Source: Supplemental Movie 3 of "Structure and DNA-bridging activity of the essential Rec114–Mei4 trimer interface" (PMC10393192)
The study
The authors use purified proteins, with no cells, to examine the structure of a minimal Rec114–Mei4 complex (C terminus of Rec114, N terminus of Mei4; budding yeast) and how it interacts with DNA. Here they combine optical tweezers with scanning confocal microscopy in a flow cell.

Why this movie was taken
It belongs to the single-molecule imaging of protein on DNA. Biotinylated lambda-DNA molecules are tethered between two 4.89 µm streptavidin-coated polystyrene beads held in laser traps. The tethers were first loaded in a channel containing 20 nM protein, part of it labelled with the red dye LD650, then moved to a protein-free channel. DNA in these experiments is usually stained with SYTOX Orange. One panel in a black–blue–white colour scale; neither text nor labels say whether it shows protein, DNA or both. The printed clock runs from 00:00 to 01:21 (read as min:s), 25 frames, about 3.4 s apart if evenly spaced. Scale bar 2 µm.

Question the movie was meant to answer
What happens, if anything, to protein-loaded DNA tethers over time when no free protein is available?

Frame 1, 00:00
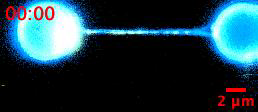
Purified Rec114–Mei4 has been loaded on lambda-DNA held between two trapped beads, with no cells and no other meiotic proteins present. In budding yeast, Rec114 and Mei4 help Spo11 make the double-strand breaks that start meiotic recombination. In earlier work the full-length proteins formed a complex of two Rec114 and one Mei4, bound DNA cooperatively and gathered into reversible condensates, and the Rec114 C terminus was important for DNA binding (PMC7968521). The minimal complex keeps the part where the subunits meet, so it asks what that part does to DNA by itself. With free protein gone, bound complexes could dissociate, slide, cluster, or hold neighbouring DNA segments together.

The DNA spans roughly 13–15 µm, below lambda's roughly 16.5 µm contour length, so it is extended but probably under low tension. A continuous thread runs between the beads with brighter patches on it, stronger over the half nearer the brighter bead. Companion movies of this study show DNA on this scale and protein as a separate signal, so the thread is probably the SYTOX Orange stain; the patches may also carry LD650. At the dimmer bead the thread widens into a short funnel. This suggests several DNA molecules anchored apart and joined along most of their length, perhaps already bridged by protein.

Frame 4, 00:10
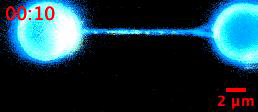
The DNA thread stays in place over these ten seconds, but the patches on it are already fading. Their brightest signal has dropped by about a quarter, while the signal remains continuous and strongest over the half nearer the brighter bead. If the patches include LD650, some Rec114–Mei4 may be leaving now that no free protein replaces it. Bleaching or loss of the DNA stain could do the same. Individual spots change from scan to scan without a traceable path, so sliding is not shown.

The end at the dimmer bead is informative about how the DNA is arranged. The signal fans out into a funnel there, with hints of two arms meeting about 1.5 µm from the bead's glowing edge. This was already present at the start and strengthens the case for several DNA molecules anchored at separate points and lying together between the beads. Protein bridging between duplexes could hold them together, probably through complexes that contact more than one DNA, but tension alone could also bring neighbouring strands close. The junction does not clearly advance, so zippering is not shown.

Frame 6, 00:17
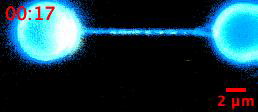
The bright patches are disappearing first from the half of the tether nearer the brighter bead. By 17 s that half has lost nearly half of its brightest signal, while the half nearer the dimmer bead is almost unchanged over the last few scans. The early bias is therefore weaker because one side fades, not because patches gather on the other, and nothing here requires complexes to slide across. If the patches include LD650, Rec114–Mei4 may be leaving that half or bleaching there, while the DNA thread itself remains continuous.

The funnel at the dimmer bead persists with its junction in about the same place, so the DNA arms show neither zippering nor clear separation. The beads have not moved apart, so the tether is not being stretched. Diffuse signal beneath the dimmer bead varies between scans and could be a loose DNA molecule anchored at only one end, but its identity is a guess.

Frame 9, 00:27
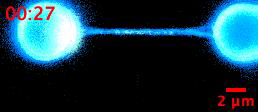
The DNA molecules remain held together at 27 s, but the bright component on them has now fallen to less than half of its starting level. What remains is strongest along the central stretch, while the segments near both beads look smooth and dimmer. The patches rearrange from scan to scan without a traceable path, so sliding or merging is not shown. Loss of Rec114–Mei4, bleaching or loss of stain could each explain the fading. The middle of the thread has widened very little, so strands spreading sideways is unlikely to be the main cause of dimming there.

At the dimmer bead the arms have begun to part. From 20 s a darker gap separates them near the bead, and their junction lies roughly half a micrometre farther into the span than at 17 s. The thread also widens near the brighter bead. This fits several DNA molecules anchored apart and held close in the middle, possibly by protein bridges. Zippering should carry the junction toward the bead, so the shift argues against it, although fluctuation of the arms could contribute.

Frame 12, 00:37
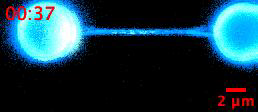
The DNA molecules stay together while the remaining bright patches draw back from the dimmer-bead side. Patches reached past the midpoint toward that bead at 27 s, but by 37 s they are mostly confined to about 4 µm of the central stretch. The bead spacing is constant, so stretching does not explain it. The thread beneath the lost patches stays about as narrow as before, so the DNA has not visibly separated there. The retreat more likely marks loss of Rec114–Mei4, bleaching or loss of stain than lost contact between duplexes.

The forks behave differently from the patches. At the dimmer bead, two arms, one fainter, remain visible, but their junction only fluctuates by a few tenths of a micrometre and does not retreat further. Near the brighter bead the DNA keeps widening, as expected if strands anchored at different points are parting there. Bridging complexes could be letting go where diverging arms pull on them, with no free Rec114–Mei4 to replace them; a slack arm moving between scans could look similar.

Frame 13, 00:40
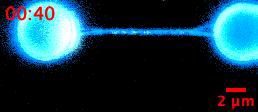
The DNA arms at the dimmer bead meet slightly closer to its surface in this scan, by about 0.3 µm, which is within the back-and-forth already seen over the preceding ten seconds. The fainter arm leaves the bundle at a steeper angle, as expected if the anchor points stay put while the meeting point shifts. Thermal motion of a slack arm is the simplest explanation. Bridges re-forming between the arms from Rec114–Mei4 already bound could also do this, but one scan cannot show zippering.

The bright central stretch still covers about 4 µm, so its shortening has not clearly continued, and its patches have rearranged again without traceable paths. The DNA bundle itself stays intact after 40 s without free protein, although roughly two thirds of the brightest patch signal has now gone. The duplexes therefore stay together while that component fades; the movie does not tell how much Rec114–Mei4 is left on them.

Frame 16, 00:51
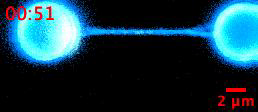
The bright patches shrink further between 40 and 51 s, yet the DNA arrangement beneath them hardly changes. Patches spanning about 4 µm at 40 s are already confined to a shorter central stretch at 44–47 s, and only a small central group remains at 51 s. Most of this loss is on the side of the brighter bead. The thread does not widen in the middle as it dims, so strands spreading sideways does not explain the fading there. Rec114–Mei4 may be leaving, or its dye or the DNA stain may be bleaching or unbinding.

The forks hold about where they were. At the dimmer bead the arms show a gap at 44 s that is weaker at 47 and 51 s, and their junction moves by only a few tenths of a micrometre in both directions. Near the brighter bead the DNA remains the broader, smoother band it had become by 37 s. Neighbouring duplexes are probably still bridged through the middle, with diverging arms only near their anchors, although the strands are not resolved along the thread.

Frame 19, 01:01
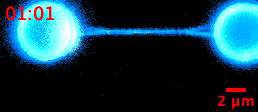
The DNA molecules diverge toward both beads while staying close together in the middle, as expected for neighbouring duplexes anchored apart and held along a shared stretch. At the dimmer bead, two arms flank a dark gap near the surface at 54 s and again, similarly clearly, at 61 s, and they meet slightly farther from the bead than at 51 s. At the brighter bead, the broad band narrows about 2 µm from the bead's glowing edge, and a small bright patch sits close to that narrowing at 61 s.

Only a short central group of patches remains, apart from isolated ones nearer the brighter bead at 57 and 61 s. The fading of patches and the opening of the forks are thus different events: most of the brightness was lost from DNA that still lies together. Rec114–Mei4 bridges are probably still holding the middle while the arms pull apart near the anchors. The patch near the narrowing could be a remaining bridge, or simply two strands overlapping. The strands cannot be resolved through the centre, so the converging arms, not the narrow thread alone, are the evidence that they remain joined.

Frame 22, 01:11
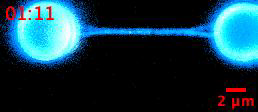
The DNA molecules remain together through the middle at 71 s while the forks near both beads stay open. The dark gap between the arms at the dimmer bead deepens somewhat, most clearly at 68 s, and the arms merge about 2–3 µm out. Their junction moves little, so any loss of bridges is slow.

The shape itself is informative. My early remark that tension alone could bring the strands together now looks weak, because tension would straighten each DNA between its own anchors, not draw them into a long shared middle with forks at both ends. Rec114–Mei4 bridges probably hold them, with many weak contacts resisting separation without free protein. In a companion movie, neighbouring DNA arms draw together as labelled protein accumulates, which supports bridging, but DNAs wound around each other could look similar.

The patch near the brighter bead is gone by 64 s while the fork remains, so it probably was not an essential bridge. Weak central patches still flicker without traceable sliding, and the steep early fading has levelled off.

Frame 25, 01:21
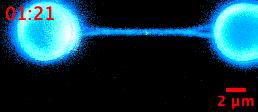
The DNA molecules end the movie still held together through the middle, with the forks opening slowly. The two arms at the dimmer bead flank a darker gap at 75–81 s than ten seconds earlier, and the thread near the brighter bead is a broad, smooth band. The junction itself shifts only within its usual scatter, so the arms neither zip toward the bead nor separate along the whole tether.

Over the full 81 s, the bright patches that covered much of the span have faded to a few central spots, with one standing out at the end. Most of that loss came in the first 40 s, while the continuous thread persisted and its middle widened only slightly. A fading component on stable DNA fits loss or bleaching of bound LD650-labelled protein, though the stain's own loss cannot be excluded.

Most simply, many weak Rec114–Mei4 contacts probably bridge the duplexes, so individual contacts can release while their neighbours hold the DNA together without free protein. Intertwined DNA remains an alternative. The movie has no matched protein-free tether, so it cannot exclude this.

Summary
The minimal Rec114–Mei4 complex probably holds neighbouring DNA molecules together through many weak bridging contacts, which loosen slowly near the anchored ends once free protein is absent. At 00:00 the DNA between the beads is a narrow thread carrying bright patches, with a short funnel at the dimmer bead, as expected for duplexes anchored apart but joined along most of their length.

Two changes follow different courses. The patches fade from the start: by 00:17 nearly half their brightest signal is gone near the brighter bead, by 00:40 about two thirds is gone overall, and then the decline levels off (time constant about 20–25 s on the display scale). The DNA thread persists. The forks open more gradually and unevenly: at the dimmer bead a gap first shows at 00:20–00:27, and the arms' junction moves in by roughly 0.8 µm over the movie. The gap is clearest at 01:15–01:21. The thread near the brighter bead widens from about 0.6 to 0.9 µm, while the middle changes by only about 10%.

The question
Partly answered. Without free protein, the DNA molecules part near both beads but do not come fully apart within 81 s, while a bright component on them fades. Comparing 00:00, 00:40 and 01:21 shows this best: the patches are mostly gone by 00:40, but the forks keep opening slowly to the end.

Companion movies show DNA on this black-to-white scale even before free protein arrives, and protein as a separate signal. The persistent thread is therefore probably the SYTOX Orange stain. The early patches differ slightly in tint from the thread and may include LD650, but compression prevents a clean separation. Protein leaving is a likely cause of both changes, yet bleaching or loss of stain could cause the fading, and motion of slack arms could add to the widening. In a companion movie DNA arms draw together as protein accumulates, which fits reversible bridging. Without a matched protein-free tether, intertwined DNA could also explain the lasting contact.

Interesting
1. DNA separates near the anchors, where diverging arms would pull hardest on bridges, while the middle stays narrow. Separation slows as the arms lengthen but is still slightly visible at the end. Moderate confidence in the pattern, low in the mechanism. Test: move two DNAs apart with four traps and measure force, with and without protein.

2. Patches fade without the middle of the DNA widening much, so most fading is not strands spreading their signal sideways. If the patches are Rec114–Mei4, few remaining or unlabelled complexes may be enough to hold the DNA. Moderate confidence in the pattern, low in the identity. Test: separate LD650 and SYTOX Orange recordings of the same tether, with force spectroscopy before and after fading.

3. The half nearer the brighter bead loses its patches first, and the brighter bead's intense face also fades throughout, while the dimmer bead's interior changes little. Protein or stain may leave the most heavily loaded DNA fastest, or bleaching may reveal itself most there. High confidence in the fading, low in its cause. Test: vary laser exposure at fixed elapsed time and ask whether fork opening changes independently of brightness.

